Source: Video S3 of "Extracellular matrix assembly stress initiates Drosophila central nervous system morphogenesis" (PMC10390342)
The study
The authors film living Drosophila embryos while the ventral nerve cord (VNC) changes shape from stage 15 onwards, and ask what cells and the surrounding basement membrane each contribute.

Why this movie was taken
To follow surface glia and collagen IV (Col4) on the VNC around the start of condensation. Col4 is seen with Col4α2-GFP, which also marks Col4 inside hemocytes; glia carry an actin label (repo>LifeAct-mScarlet in the confocal films; presumably the same in part 1). PIV maps show local motion: colour is speed, arrows are direction. Part 1: lattice light-sheet, glia left, Col4 right, PIV below; clock hh:mm; interval probably 2 or 5 min. Part 2: confocal, glia and Col4 above, PIV below; probably the VNC tail, 5 min per frame. Part 3: Col4 at the head (top) and tail (bottom) of one VNC, PIV at right; head end up; 30 s per frame, clock hh:mm:ss. Clocks are separate for each part. Scale not stated.

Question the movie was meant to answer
How do Col4 and surface glia move on the VNC, in which direction, when relative to each other, and does this differ between head and tail?

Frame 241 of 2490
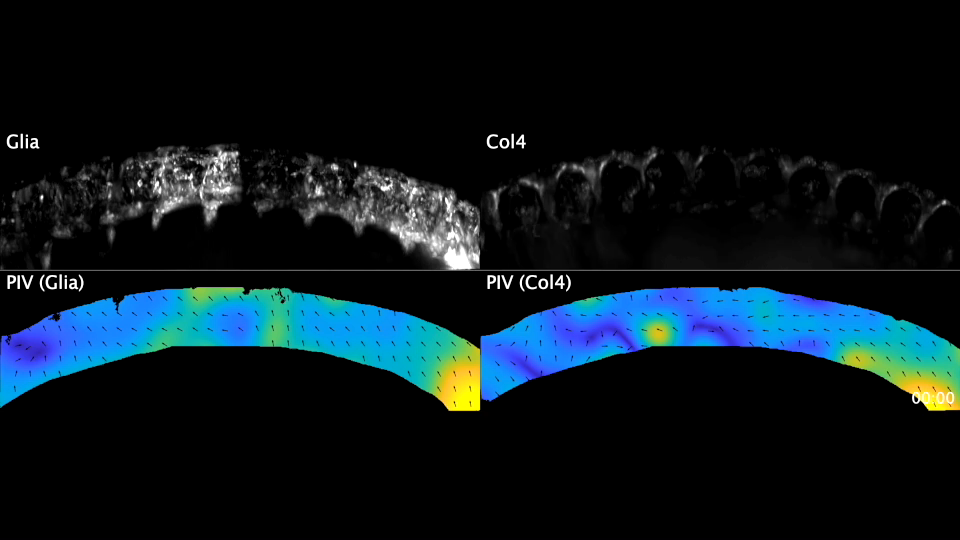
The embryonic ventral nerve cord is a segmented cylinder of neurons and glia, with surface glia as its outer cell layer and a collagen IV-containing basement membrane over them. In earlier work, migrating hemocytes supplied much of the embryo's collagen IV, and the cord's shortening from late embryogenesis (condensation) required both this matrix and glia. Glia can contract through actomyosin, while the matrix could transmit force, stiffen the surface or be carried along. Comparing the two motions tests how closely they are coupled.

At 00:00 the cord is still long and arched. Glial actin forms a nearly continuous meshwork with regularly spaced points along the inner edge, probably glia at segmental boundaries or nerve roots; its abrupt brightness step is probably an image join. Collagen IV outlines a row of dome-shaped, segmentally repeated units, and the brighter spots may be hemocytes rather than deposited matrix.

Both layers already move fastest at the same end, with arrows pointing inward along the cord. This may be the tail, but orientation is not given. Elsewhere glial flow is fairly coherent, whereas collagen IV is mostly slow with mixed directions. Its isolated fast spot could be a moving hemocyte or tracking noise. One time point cannot show which layer leads or whether sustained condensation has begun.

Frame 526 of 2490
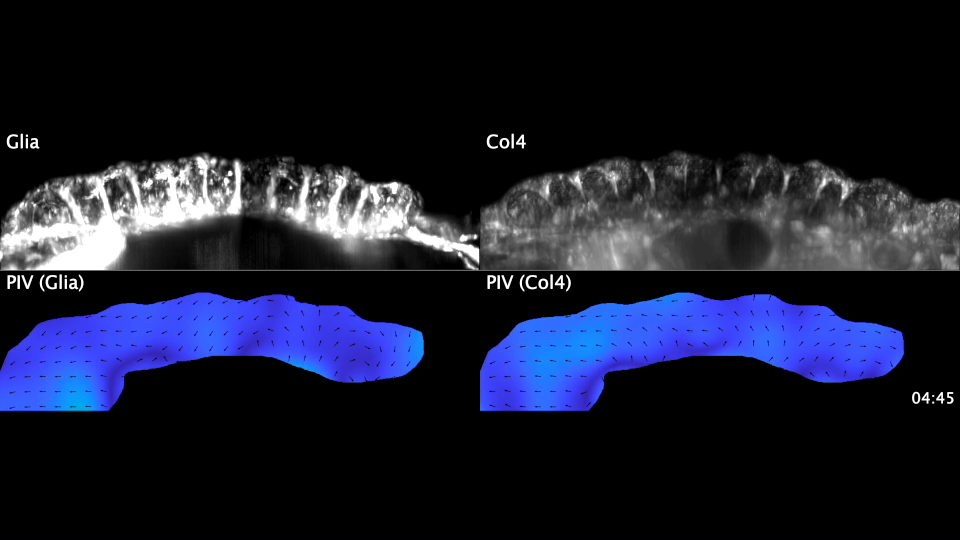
The cord condenses here mainly by its tail being drawn toward the head, and in the tail surface glia and collagen IV travel together. Fast motion in both layers spreads from the tail forward between 00:50 and 02:20, weakens by 03:10 and is nearly gone by 04:00, so this is a transient pulse, not a steady creep. The head half moves much less. The retracting tip leaves stretched, glia-wrapped strands, probably posterior nerves, which together with the brain appearing at the opposite end settles the orientation left open earlier.

As the cord shortens, its segmental units crowd closer together and bulge. Glial actin resolves into transverse bars at the same positions as the collagen IV clefts between units. These may be the segmentally spaced dorsoventral channels, where collagen IV was found in earlier work (PMC5714436).

The layers differ in the middle of the cord: glia already drift headward there in the first hour, whereas collagen IV barely moves until about 01:30 and catches up by 02:00–02:30. Glia moving first would fit glial pulling on attached matrix, but early collagen IV signal there is dim and poorly tracked, so this is not a secure lead. Collagen IV also appears slower at the extreme tip from about 01:35 to 02:50, perhaps because neighbouring tissue is tracked. The earlier isolated collagen spot does not persist, which favours noise or a passing hemocyte.

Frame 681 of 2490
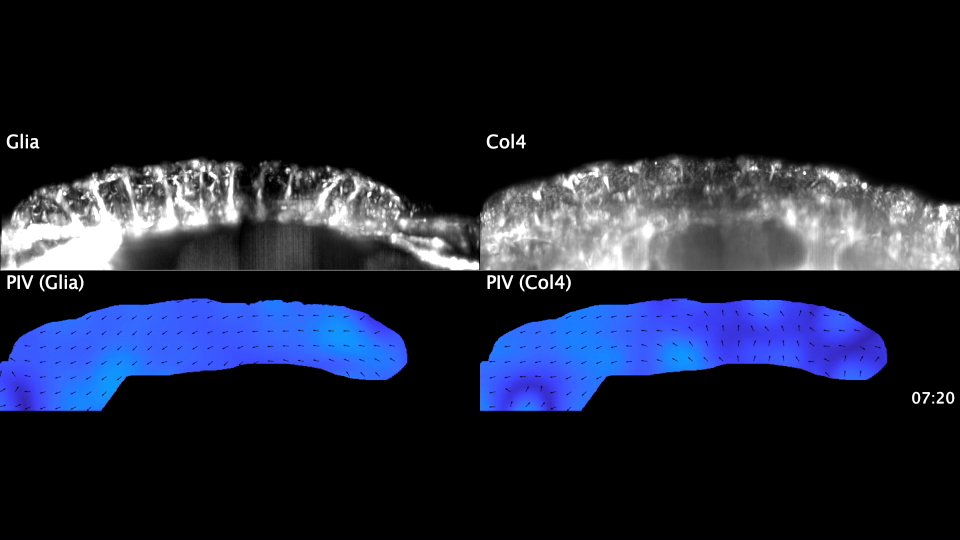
The cord is in a slow phase that refines its shape more than its length. The tail tip hardly shifts from 04:45 to about 06:30, then edges headward by 07:20, far less than in the first pulse. Around 06:00–06:30 the tail of both layers drifts slightly away from the head, a small shared relaxation or an embryo movement. Glial flow near the tail then reverses and picks up from 06:55, and by 07:20 it points headward along most of the cord, suggesting that a modest second phase of shortening is beginning.

Collagen IV does not clearly follow this reversal: its tail arrows are mixed at 06:55 and 07:20. This could mean looser coupling, but signal from deeper tissue could mislead tracking at such low speeds.

The bulging segmental units flatten into a smoother contour. Glial transverse bars persist, while collagen IV clefts become short and patchy, probably as neighbouring units pack together. Collagen IV signal also rises around the cord, perhaps from matrix, hemocytes or fat body; display scaling or yolk autofluorescence could contribute, so this does not show deposition on the cord.

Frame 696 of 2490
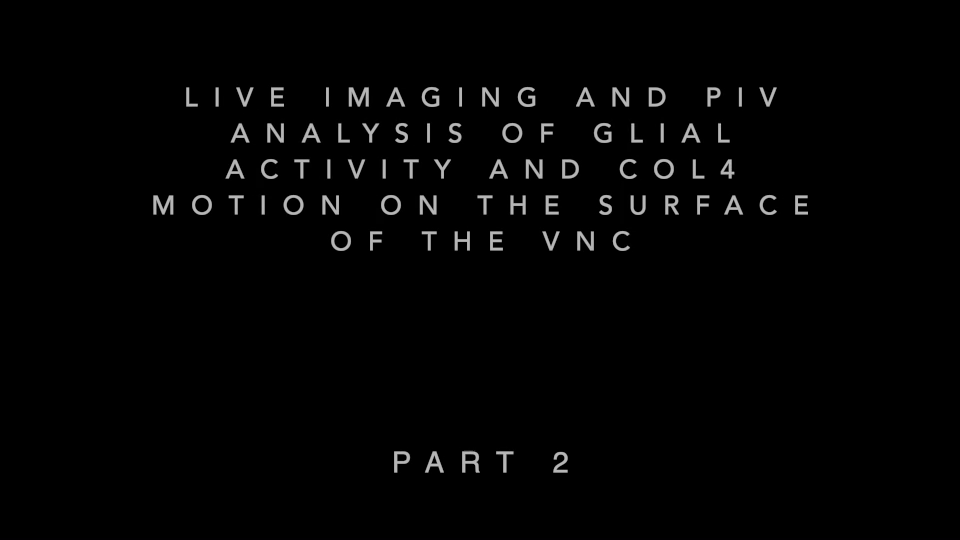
No cord tissue is visible now, because a title card introduces part 2, so this interval adds no evidence about the glia or collagen IV. Part 1 is last seen at 07:20, just as glial flow had turned headward along most of the cord. The second phase of shortening suggested earlier therefore stays unconfirmed.

Part 1 does show a transient pulse of tail retraction shared by both layers, but not which layer drives it. The next part turns to glial activity and collagen IV motion on the cord surface, where the two layers meet. If glial contraction pulls an attached matrix, glial actin should rearrange locally and nearby collagen IV should move the same way, together or just after. Weak attachment should let the layers slip past each other. Even matched motion would not prove that glia generate the force. Part 2 has its own clock, so its timing cannot be aligned directly with part 1's pulse.

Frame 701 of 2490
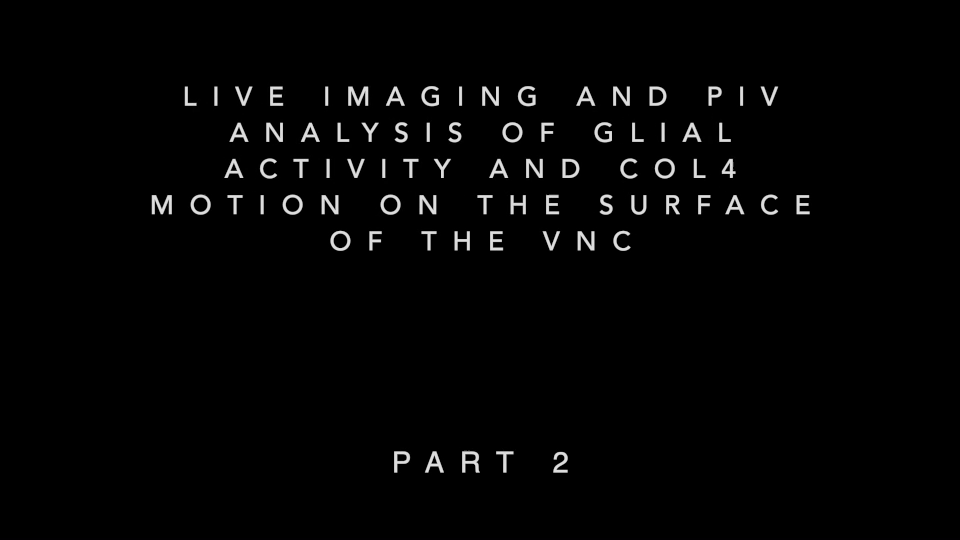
The cord stays out of view because the part 2 title card is still showing, so this interval says nothing new about glia or collagen IV. The earlier conclusion stands: in part 1 both layers shared a transient pulse of tail retraction, without showing which one drives it.

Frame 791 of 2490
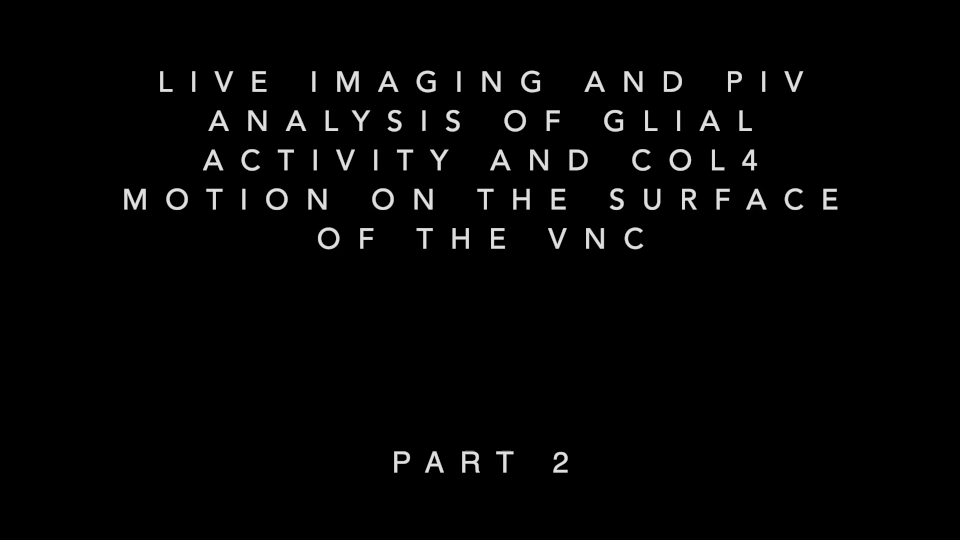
The cord remains out of view behind the part 2 title card throughout this interval, so nothing new can be said about how surface glia or collagen IV behave. The open questions from part 1 carry over unchanged: whether glia pull the matrix or the two layers are moved together, and whether the late headward glial flow marks a real second phase of shortening.

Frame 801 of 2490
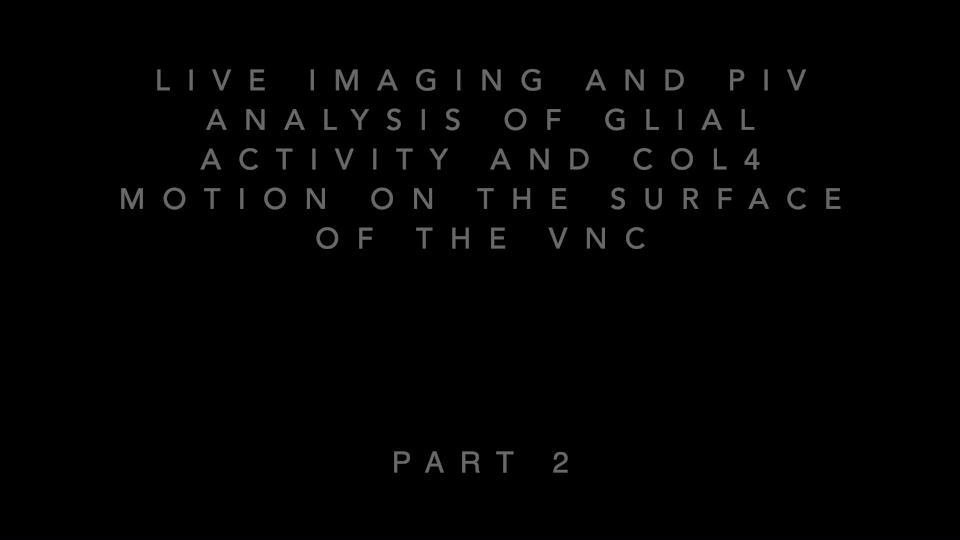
The cord is still out of view while the part 2 title card fades out, so these frames add no evidence about surface glia or collagen IV. The reading from part 1 stands: both layers shared a transient pulse of tail retraction, with the driver unresolved and a second phase of shortening only suggested.

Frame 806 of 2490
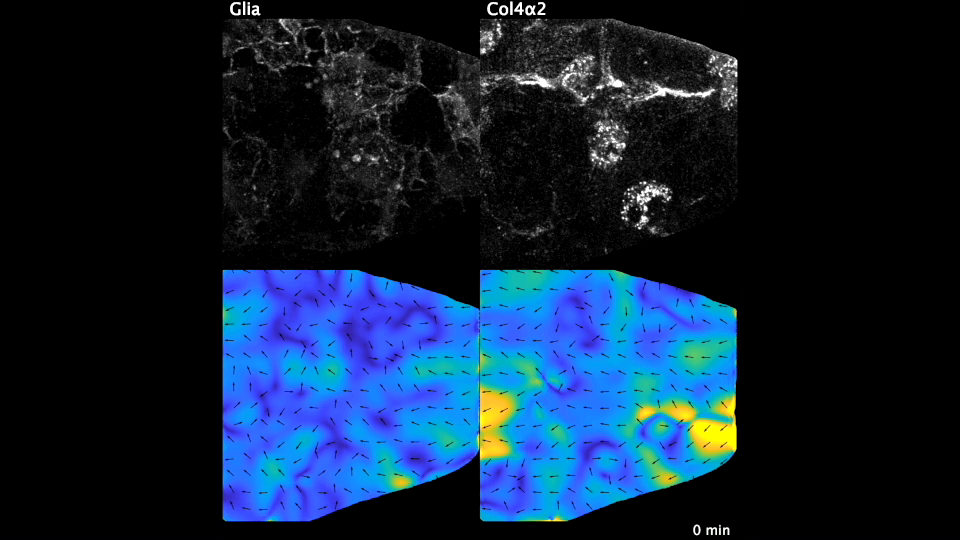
At the cord's probable tail, the surface glia do not yet form a uniform sheet: LifeAct shows actin-rich cell edges and fine processes around dark gaps, which may be uncovered surface, dim glia or tissue outside the focal plane. Collagen IV lies in two pools. One is a thick lengthwise strand with a crosswise branch, probably deposited matrix along a groove or the midline. The other is bright puncta inside large rounded cells, almost certainly hemocytes carrying collagen IV in their secretory pathway. This supports the earlier idea that some bright spots in part 1 were hemocytes.

Both layers mostly move away from the tapered end, probably headward, most coherently near the tip in glia and with mixed directions farther forward. Collagen IV looks faster, but one peak surrounds a hemocyte and another lies where signal is sparse, so cell migration or tracking noise could explain them. A single time point cannot show who leads.

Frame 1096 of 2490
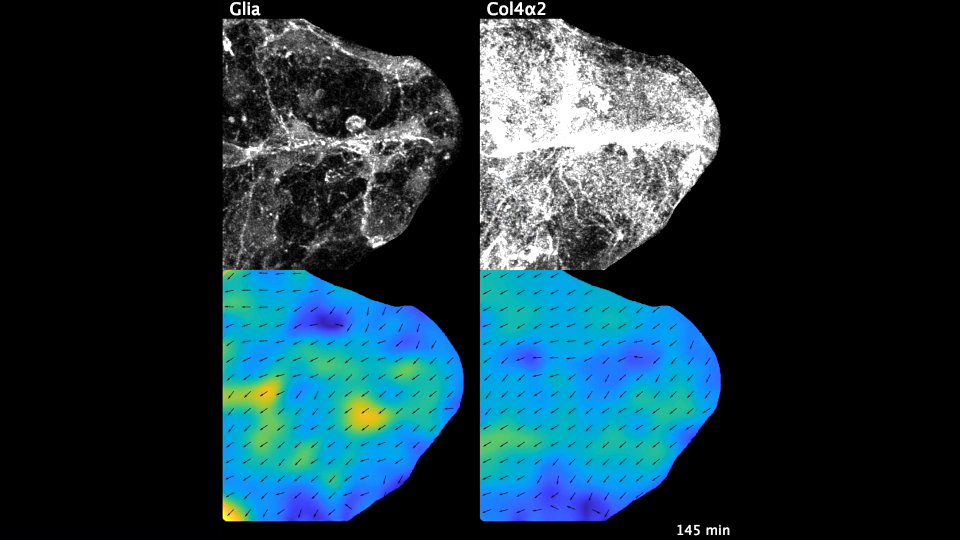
The cord's tail retracts headward while its surface acquires a collagen IV coat. At first collagen IV is mostly a midline strand and hemocyte puncta; by 45–70 min fine fibrils fan sideways from the midline, and by 120–145 min a dense sheet covers the surface. The surface travels about one field width headward, so part of this change is carried in from behind, but the gaps around one persisting fan of fibrils also fill in. In earlier work hemocyte-deposited puncta grew into fibrils, and fibrils were remodelled into a sheet by stage 15 (PMC5714436); saturation here prevents measuring deposition. Glial actin also strengthens, with a lengthwise cable over the collagen strand by 95 min, but dark cell areas remain.

Both layers move headward slowly at first, speed up after 25 min, are fastest at about 40–85 min and run at less than half that pace by the end. The flow maps show collagen IV much faster than glia from about 30 to 115 min. However, glial and collagen IV features themselves advance at nearly the same rate, glia slightly faster after about 80 min. The map difference is therefore weak evidence that collagen leads, and may reflect scaling or averaging. The midline of both layers drifts sideways together, as whole-cord rolling would produce. The rounded tip drawing inward at 120–145 min confirms the tail. Slow islands coincide with some hemocytes at 95–120 min, so these cells are probably not simply carried by the matrix. The shared motion suggests coupling, without identifying the driver.

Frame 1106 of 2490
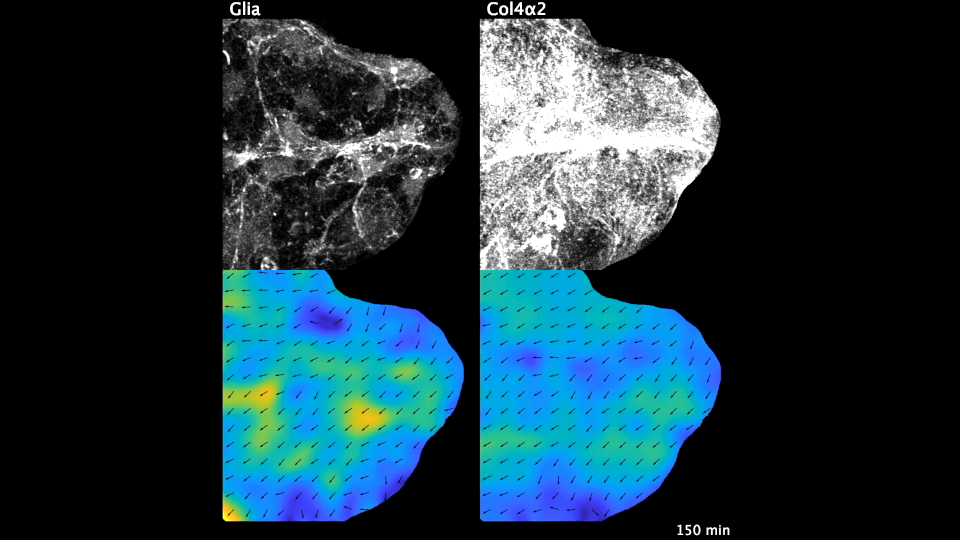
The tail keeps remodelling its surface while it retracts little. Over these 5 min the tip barely shifts, but the flanks draw in, so the end becomes a narrower, rounded lobe; cropping of the outline could exaggerate this. Behind the tip, a transverse glial process changes from a nearly straight strand into a thinner, curved one, suggesting local actin rearrangement or a change in tension or focal plane. The collagen IV sheet and thick midline strand persist, and bright clusters, probably hemocytes, appear at different places, consistent with cells moving over a more stable matrix.

Both layers still point headward and sideways, but the glial flow map is almost identical to that at 145 min despite the changed image, so it may be averaged or repeated and adds little independent timing evidence. Glial features still advance slightly faster than collagen IV, as they have since about 80 min, but the gap is too small to say that either layer leads.

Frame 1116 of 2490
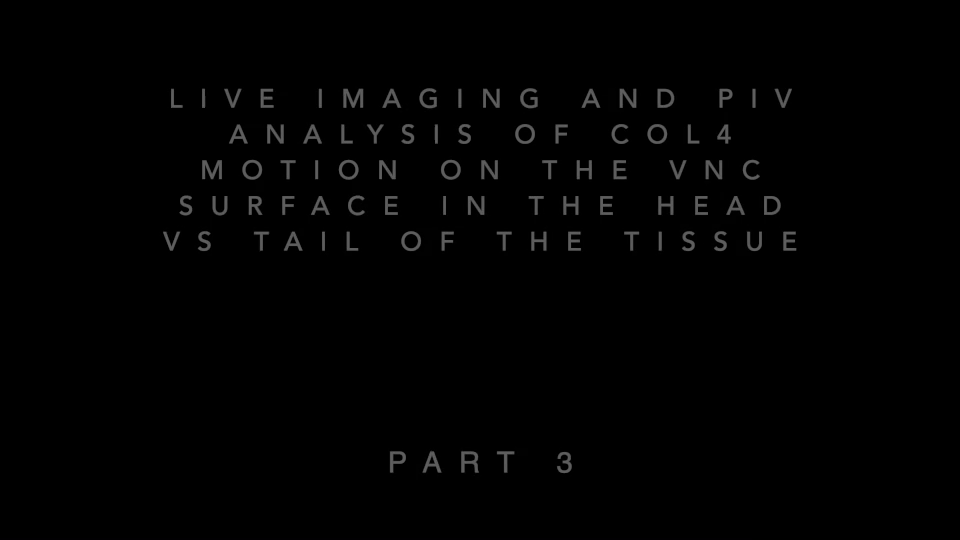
The cord is out of view behind the part 3 title card, and part 2 ended at 150 min without further change, so this interval adds no evidence about glia or collagen IV. Part 2 leaves the tail retracting headward beneath a filled-in collagen IV sheet, with glia and matrix sharing direction but neither clearly leading. Whether the tail was still shortening when filming stopped is unknown.

The next part follows collagen IV at both ends of one cord. If shortening is mainly tail retraction, as part 1 suggested, tail matrix should move headward while head matrix stays slow. If both ends are pulled inward, the two flows should converge. Similar motion in the same direction at both ends would instead suggest the whole cord or embryo shifting. Without a glial channel, this comparison can show where the matrix moves, but not whether glia pull it.

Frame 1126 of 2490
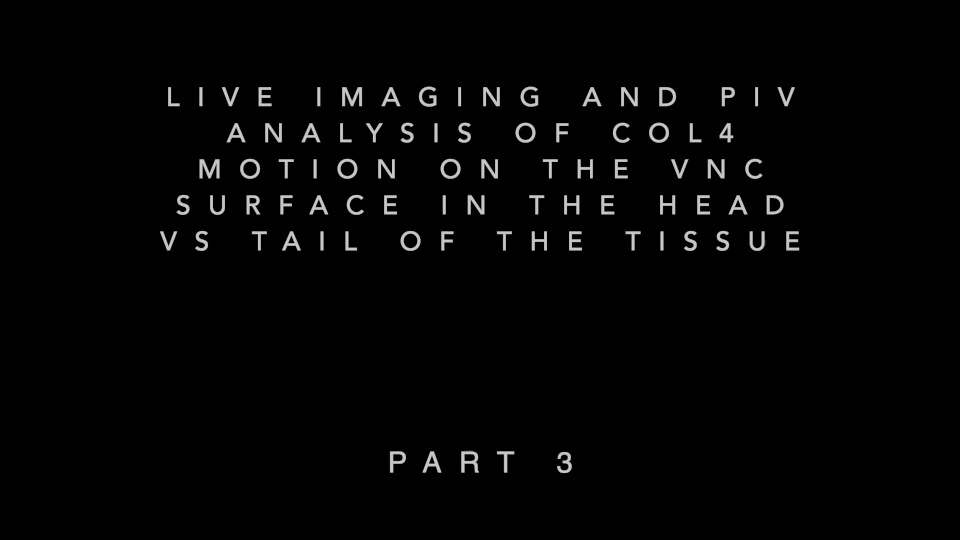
The cord is still out of view behind the part 3 title card, so this interval adds no evidence about how collagen IV moves at the head or tail. The reading from parts 1 and 2 is unchanged: the tail retracts headward with glia and matrix sharing direction, and the driver is unresolved. Whether head matrix stays slow or moves to meet the tail remains to be seen.

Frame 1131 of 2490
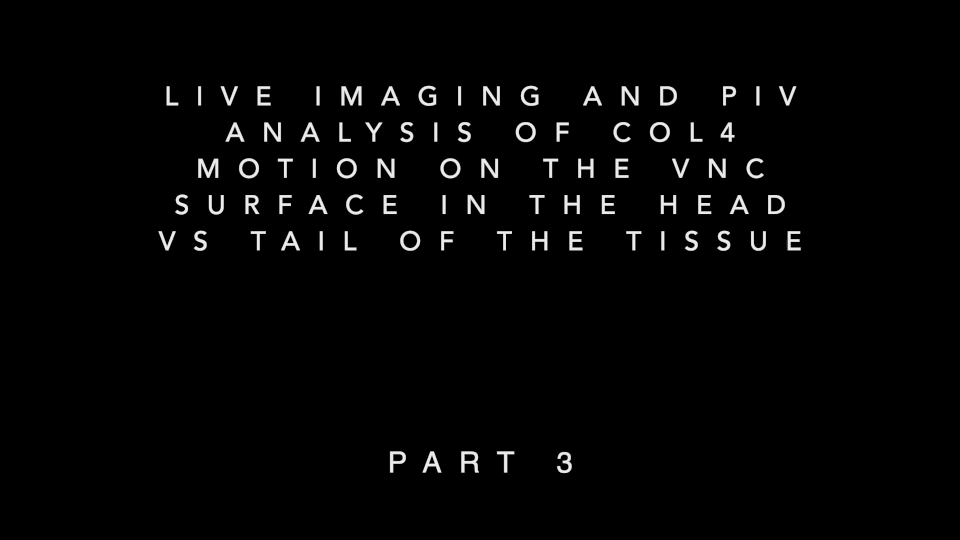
The cord is still out of view because the part 3 title card is only brightening, so this interval shows nothing new about how collagen IV moves at the head or tail. The questions carried over from parts 1 and 2 stand as they were: whether head matrix stays slow while tail matrix moves headward, or whether the two ends converge, and what drives the motion that glia and matrix share.

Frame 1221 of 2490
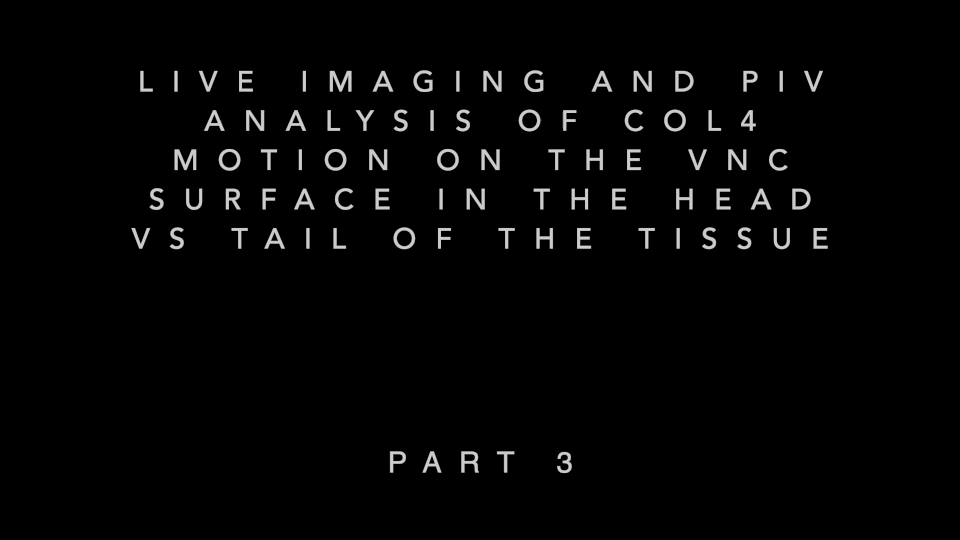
The cord stays out of view behind the part 3 title card, which is starting to fade, so this interval adds no evidence about collagen IV at the head or tail. The reading from parts 1 and 2 is unchanged: the tail retracts headward with glia and matrix sharing direction, and the driver is unresolved. Whether head matrix stays slow, converges with the tail or moves along with it remains the open question for the recording that follows.

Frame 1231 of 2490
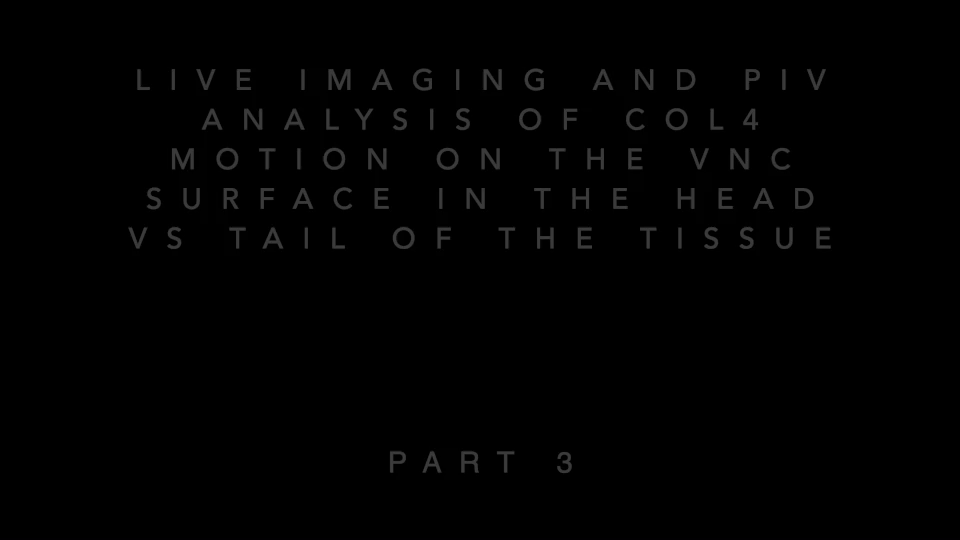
The cord is still out of view while the part 3 title card fades almost to black, so this interval adds no evidence about collagen IV at either end of the tissue. The reading from parts 1 and 2 stands: the tail retracts headward with glia and matrix sharing direction, the driver is unresolved, and the behaviour of head matrix during tail retraction remains untested.

